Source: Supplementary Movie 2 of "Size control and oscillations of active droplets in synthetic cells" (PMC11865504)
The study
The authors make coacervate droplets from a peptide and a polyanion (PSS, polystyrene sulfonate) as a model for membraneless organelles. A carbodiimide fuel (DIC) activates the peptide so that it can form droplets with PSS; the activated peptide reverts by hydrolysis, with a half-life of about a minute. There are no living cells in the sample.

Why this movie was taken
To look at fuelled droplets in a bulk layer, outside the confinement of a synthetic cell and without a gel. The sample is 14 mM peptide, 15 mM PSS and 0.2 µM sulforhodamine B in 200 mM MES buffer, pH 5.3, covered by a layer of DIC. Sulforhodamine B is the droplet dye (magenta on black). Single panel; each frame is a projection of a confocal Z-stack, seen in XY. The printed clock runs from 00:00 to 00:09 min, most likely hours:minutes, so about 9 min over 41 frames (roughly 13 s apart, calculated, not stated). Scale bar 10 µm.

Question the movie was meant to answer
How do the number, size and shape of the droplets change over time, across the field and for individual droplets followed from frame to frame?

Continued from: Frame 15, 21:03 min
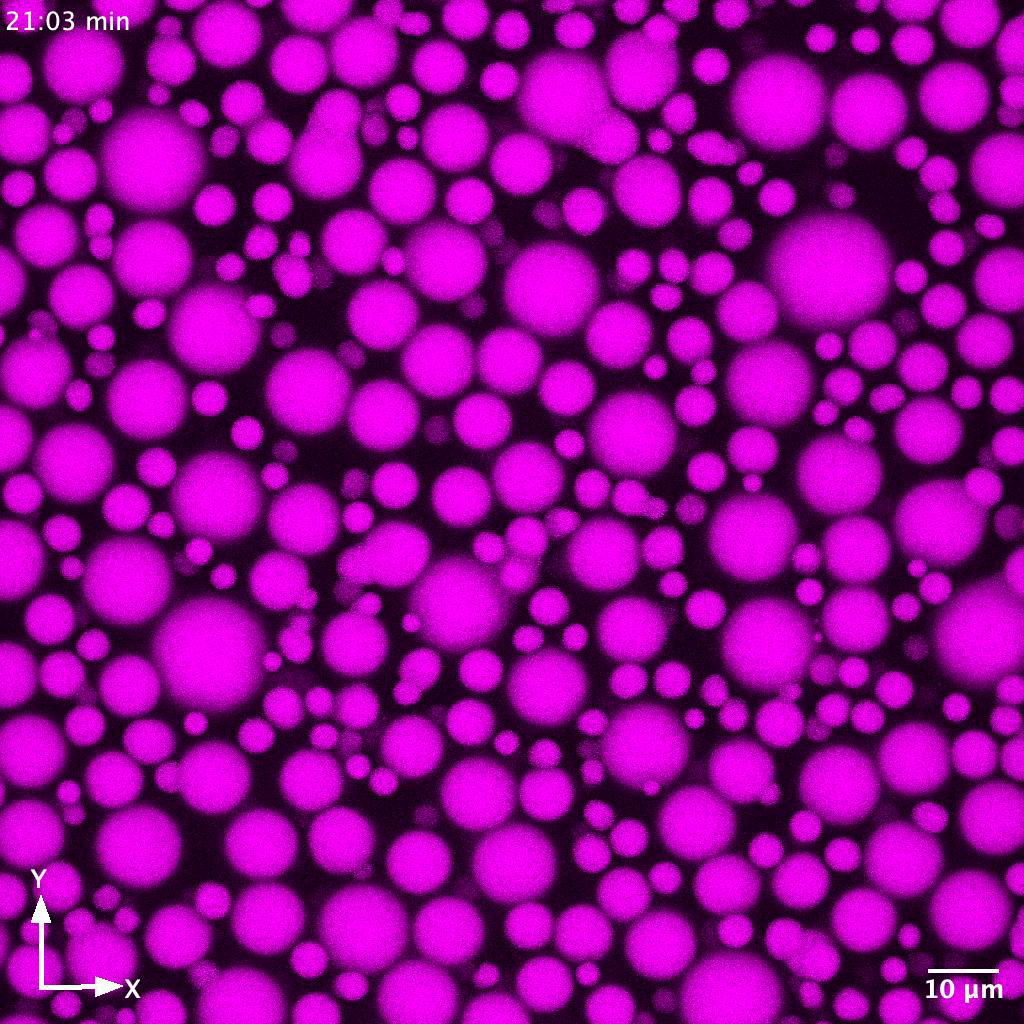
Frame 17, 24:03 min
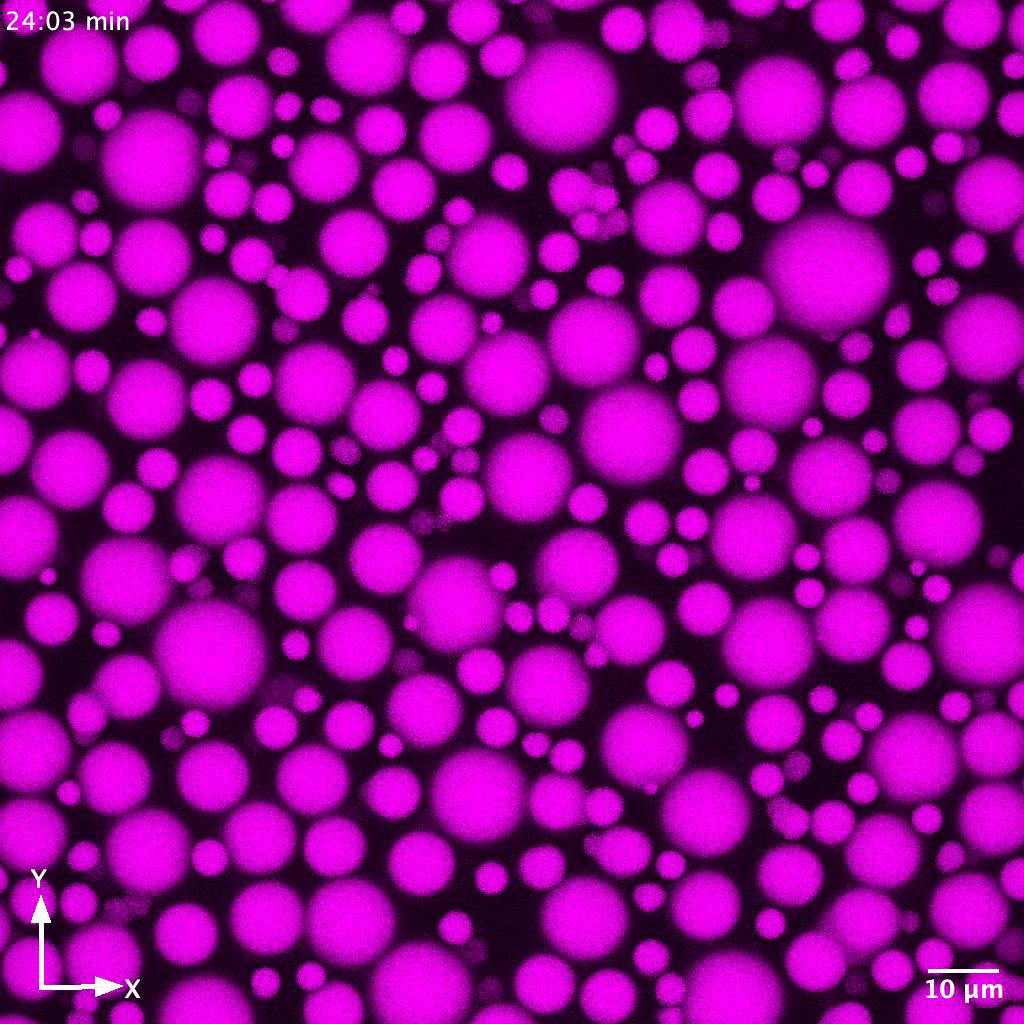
The layer reaches a plateau in which undisturbed droplets change according to their size. The covered field, rising since the start, levels off at 56–57%. Over these 3 min settled droplets of 6–8 µm nearly all widened, typically by 0.6 µm; those of 10–12 µm hardly changed; and the few of 12–14 µm narrowed by about 0.3 µm. Fuel is therefore not running out. Supply and hydrolysis probably balance overall, with large droplets losing material and small ones gaining it, although small fusions could add to the latter.

Fusion still coarsens the centre. Within the first 90 s a touching pair of about 9 and 10 µm was replaced by one of about 12 µm, which their volumes, if spherical, can supply. Two droplets just beneath widened in place to about 12 and 14 µm as smaller neighbours vanished. The survivors then barely moved and did not widen for 90 s, so growth there needed contact. At top centre, a 13 µm droplet became a round 15 µm one in the second 90 s as a 10 µm neighbour vanished.

Small droplets again occupy cleared gaps, either sinking in or newly condensed. The big upper-right droplet is still slightly oval, so some surface pinning may persist.

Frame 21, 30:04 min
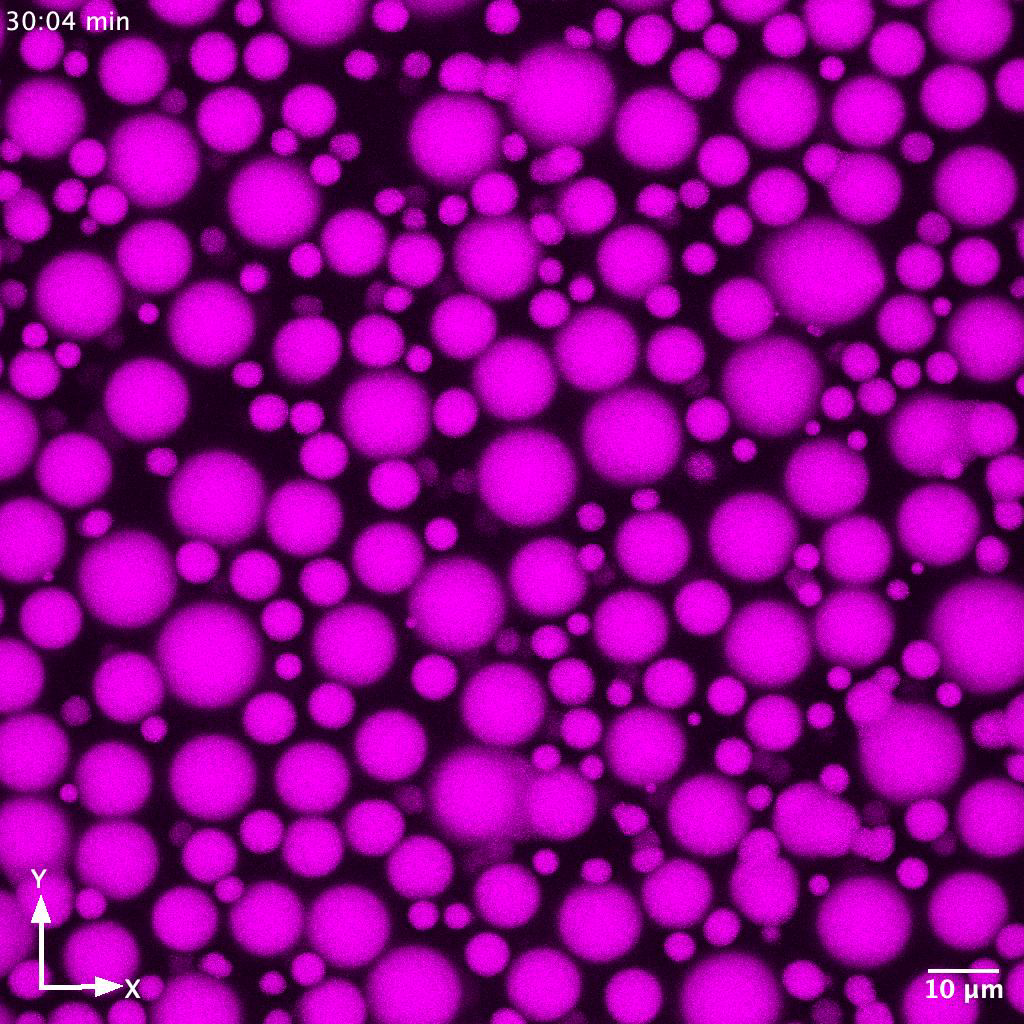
Fusion goes on inside a layer that is close to steady state. In the last 90 s, two droplets of about 8 and 9 µm near the top, left of centre, vanished and left a dark gap as their 10 µm neighbour widened almost in place to about 12.5 µm. Left of centre, droplets of about 10.5 and 10 µm joined into an elongated body that became a round one about 12 µm wide 90 s later. Both sets roughly conserve volume, if spherical, so the peptide–PSS still flows as a liquid. Several lobed bodies toward the lower right could be further mergers, or droplets overlapping in projection.

Between fusions, size decides a droplet's fate. The big droplet at left narrowed from about 15 to 14 µm in these 6 min and the top-centre one from 14.7 to 14.1 µm, while settled 8–10 µm droplets typically gained about 0.3 µm. The covered field and droplet count barely changed, so supply as a whole has not weakened: hydrolysis probably exceeds uptake in the large droplets only.

The big upper-right droplet has become more angular again, with its corner at the former tip site, so its edge is probably still pinned.

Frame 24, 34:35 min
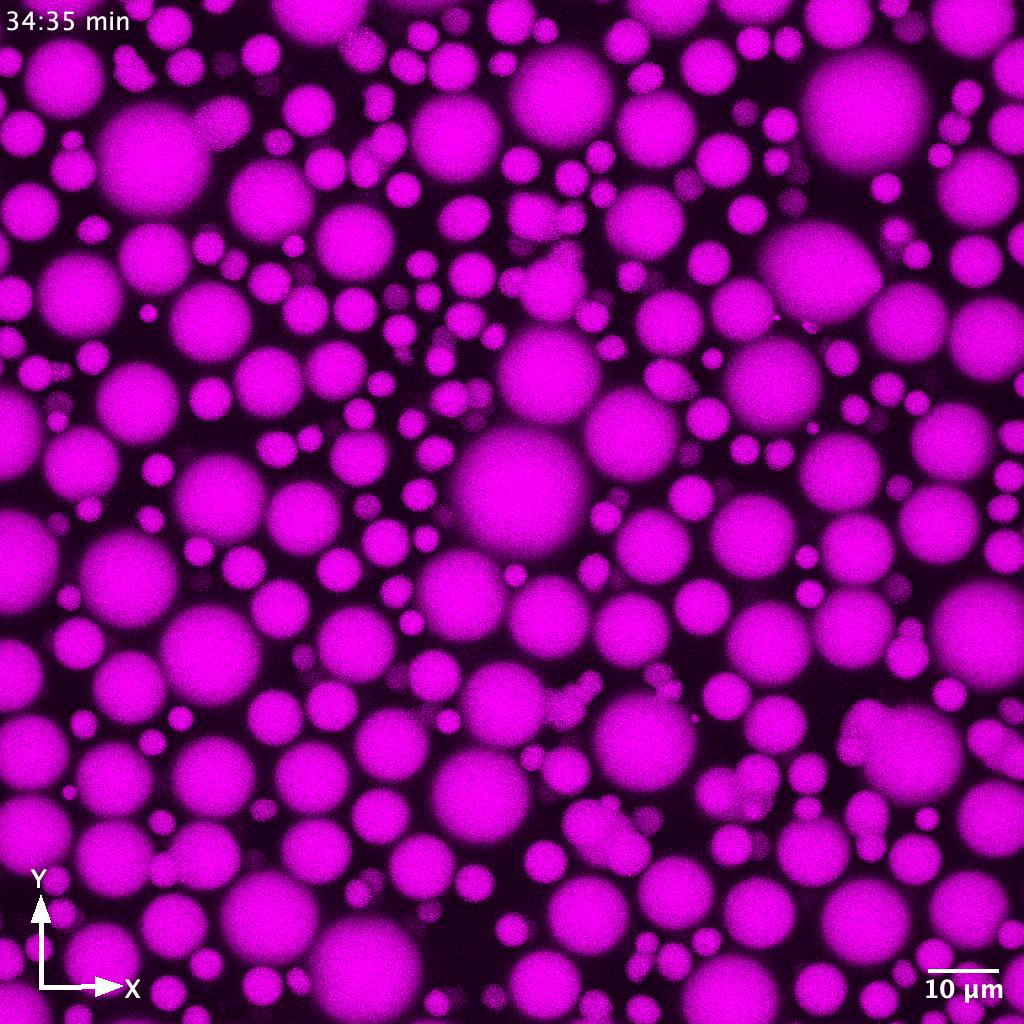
Fusion is still building the largest droplets, and these then shrink while smaller ones grow. Within the first 90 s, six or so central droplets, up to about 12 µm wide, vanished, leaving a dark gap around a 13 µm droplet that widened nearly in place to about 18.5 µm and a new one of about 14.5 µm. Volumes before and after roughly match if the droplets are spherical, supporting chain merging. Similar mergers produced a 16 µm droplet at upper right and a 15 µm one at lower left in the last 90 s.

The new central pair then narrowed by about 1 µm in 3 min, and settled 12–14 µm droplets lost about 0.5 µm over the whole interval, without touching anything. Settled 6–10 µm droplets meanwhile typically gained about 0.4 µm. Fading would narrow all sizes together, so hydrolysis probably outpaces uptake only in large droplets.

Droplets of 3–5 µm refilled the central gap within 3 min. They may have sunk from above, nearer the DIC layer, or condensed there, since peptide lost by the giants can be reactivated.

The big upper-right droplet remains tapered, consistent with pinning.

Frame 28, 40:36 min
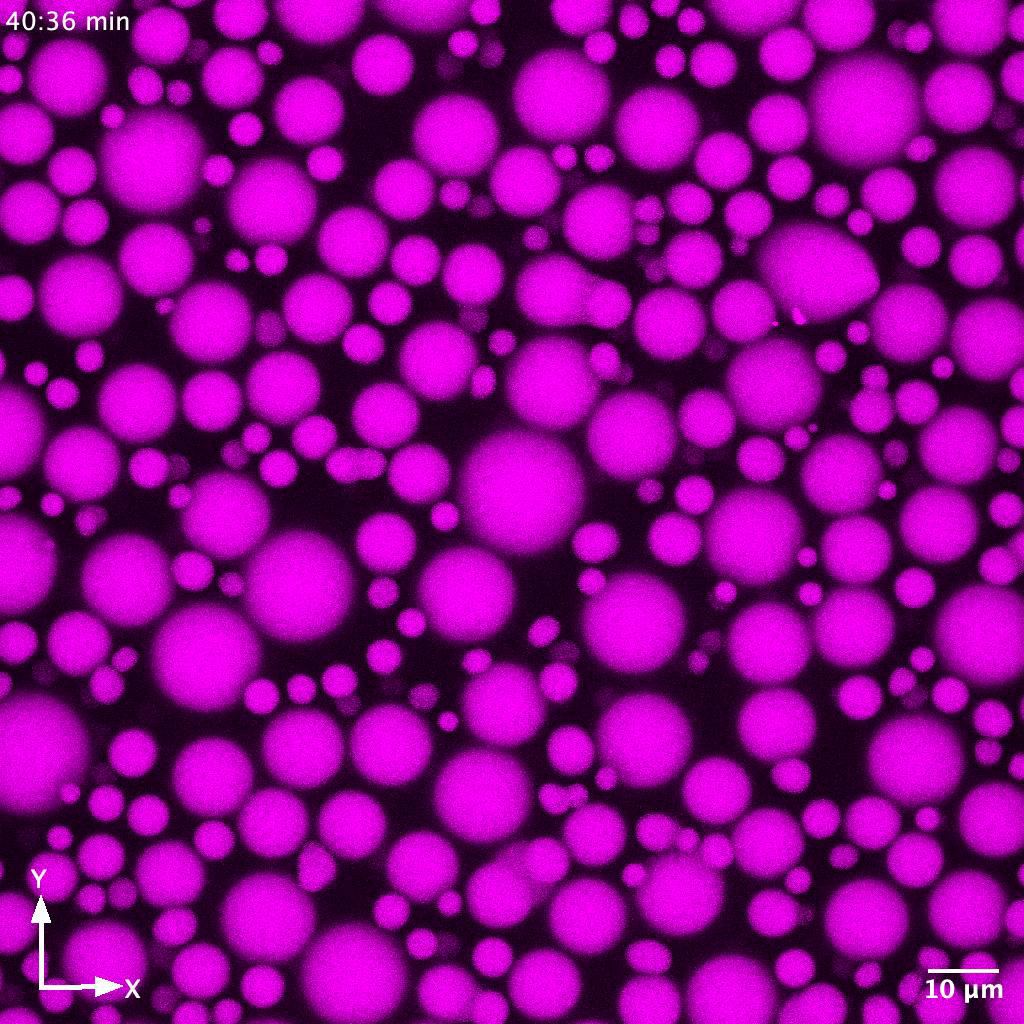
Fusion still coarsens the layer, and the giants it makes shrink steadily afterwards. Just below the centre, 11, 10 and 8 µm droplets became an elongated body within 90 s and a round one about 14 µm wide by the next 90 s. Left of centre, droplets joined stepwise: a new 14 µm droplet, probably built from neighbours, apparently took in a 10 µm one 90 s later and reached about 15 µm. If spherical, both sets roughly conserve volume, so the peptide–PSS still relaxes as a liquid. The gap beside the central giant now holds droplets up to 10 µm, probably by fusion of smaller arrivals.

Without visible contact, the central giant narrowed from about 17.5 to 17 µm and the upper-right one from 16.5 to 15 µm. Settled 10–11 µm droplets barely changed, and those of 6–10 µm typically gained 0.5–0.7 µm. In closely related peptide–PSS droplets, activation occurs mainly outside and hydrolysis inside (PMC10582082). Loss then probably scales with volume while diffusive supply scales with radius, which penalises large droplets and favours small ones, with the balance here near 9–10 µm.

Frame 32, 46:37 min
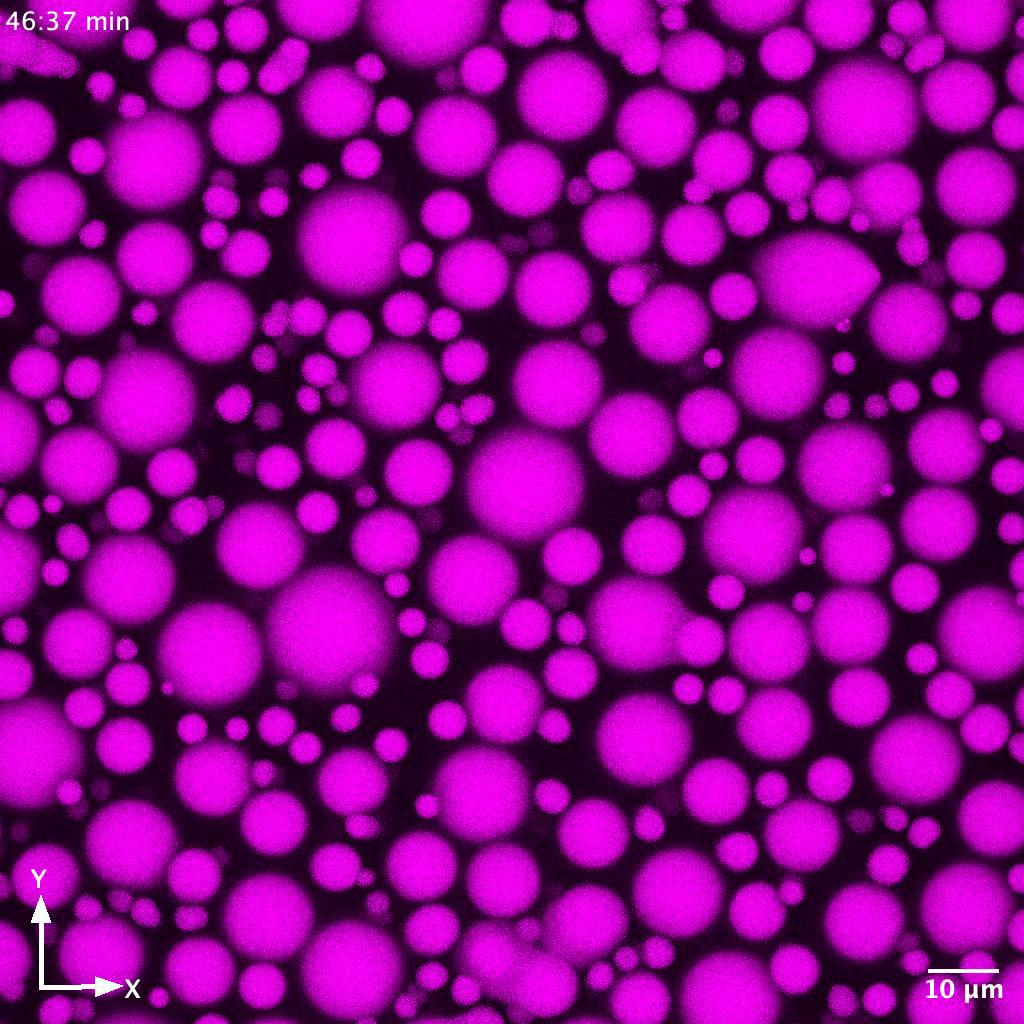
Chain fusion has flared up again, now left of centre, while undisturbed large droplets keep losing material. A 10.5 µm and a 9 µm droplet there first became one about 12 µm wide. In the next 90 s, three or four neighbours of about 9.5 µm or less gave way to a round 15 µm droplet; nearby, a 14 µm droplet shifted down and widened to about 17 µm as two 10–11 µm droplets vanished. In the last 90 s, a row of three was replaced by one of about 13.5 µm. If spherical, each set roughly conserves volume.

Faint 3–5 µm droplets crowd the cleared gaps, arriving from above or newly condensed.

Away from contact, the central giant narrowed from about 17 to 15.5 µm in 6 min and settled 12–14 µm droplets lost about 0.4 µm, whereas those of 6–10 µm typically gained 0.5–0.7 µm. The covered field stayed near 56%, so this looks like a size-dependent steady state rather than decay. The tapered upper-right body kept its tip in place, strengthening the case for surface pinning; it swelled slightly near 43:36, perhaps by absorbing a neighbour.

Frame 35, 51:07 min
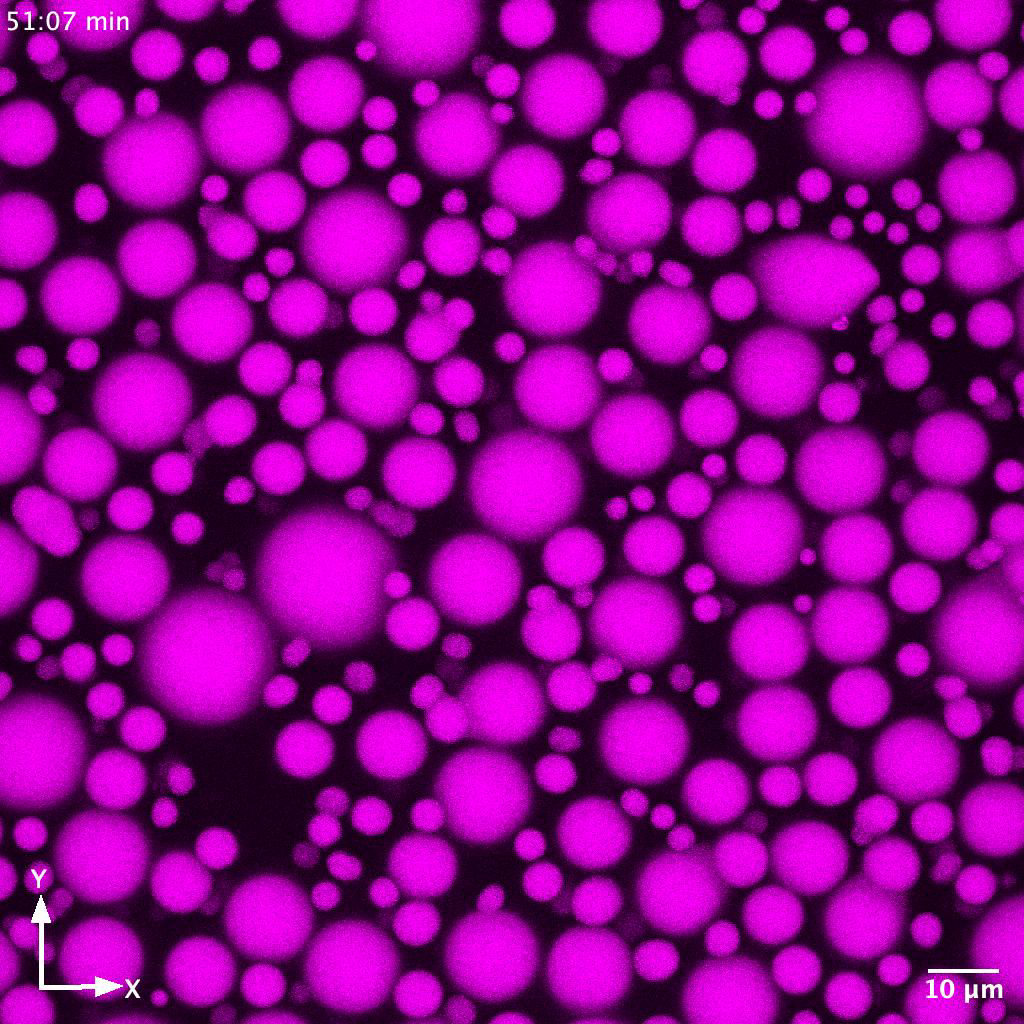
Fusion has rebuilt two giants left of centre, while undisturbed large ones still lose material. Growth there came mainly in the last 90 s: a 14 µm droplet vanished as its 16 µm neighbour shifted toward its place and reached 18 µm, while the droplet beside it widened from about 15.5 to 17.5 µm as 10.5 and 9 µm droplets below it disappeared. If spherical, both sets roughly conserve volume. Above centre, two 10–11 µm droplets touched and became one of 13.5 µm within 3 min, and at upper right a lobed mass rounded into a 16 µm droplet, so the peptide–PSS remains liquid.

The minutes-old gap at upper right already holds many 2–4 µm droplets, whereas the newest gap, lower left, is almost empty. Gaps therefore start to refill within minutes, by arrival from above or new condensation.

The central giant and several 12–14 µm droplets narrowed by roughly 0.4–0.5 µm without visible contact, while 6–8 µm ones did not. Each change is small, but the shared trend again fits hydrolysis outpacing supply in large droplets only. The tapered body keeps its tip.

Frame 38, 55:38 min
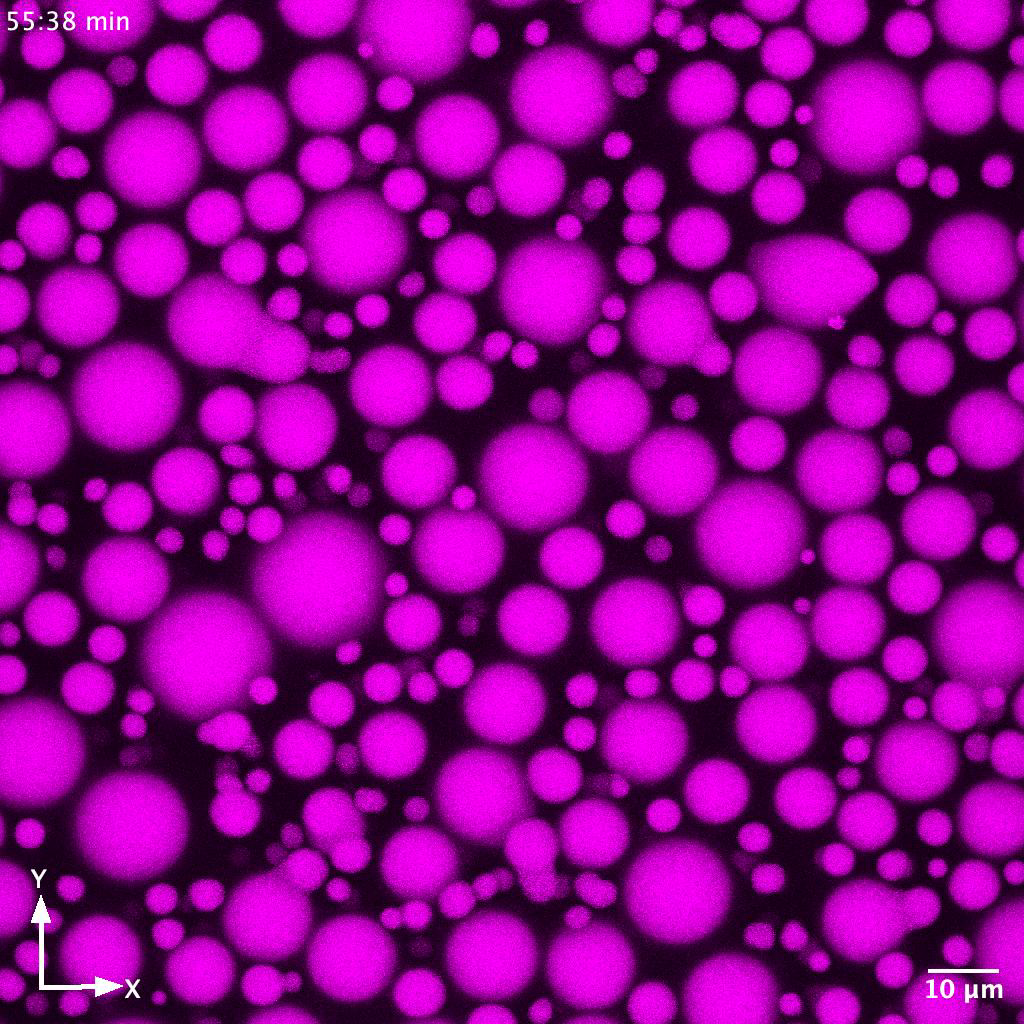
Pairwise fusion now predominates across the field. At upper left, a 13 µm droplet took in a 10 µm neighbour within 90 s, and the resulting 15 µm droplet then stayed put. In the last 90 s, 11.5 and 10 µm droplets near the top gave way to one of 14 µm, 12 and 11 µm droplets at lower right to one of 14 µm, and three or four at lower left to one of 15 µm. If spherical, each set roughly conserves volume, so large droplets still merge and round as liquids. A lobed body at upper left may be another merger, or overlap.

The two largest droplets narrowed without visible merging, from about 18 and 17.5 µm to 17.5 and 17 µm, again consistent with hydrolysis exceeding supply in large droplets. Settled 8–10 µm droplets kept their width and 6–8 µm ones gained slightly. The tapered body kept its tip.

Small droplets entered the lower-left gap within 90 s of its last appearance, so cleared floor is repopulated quickly.

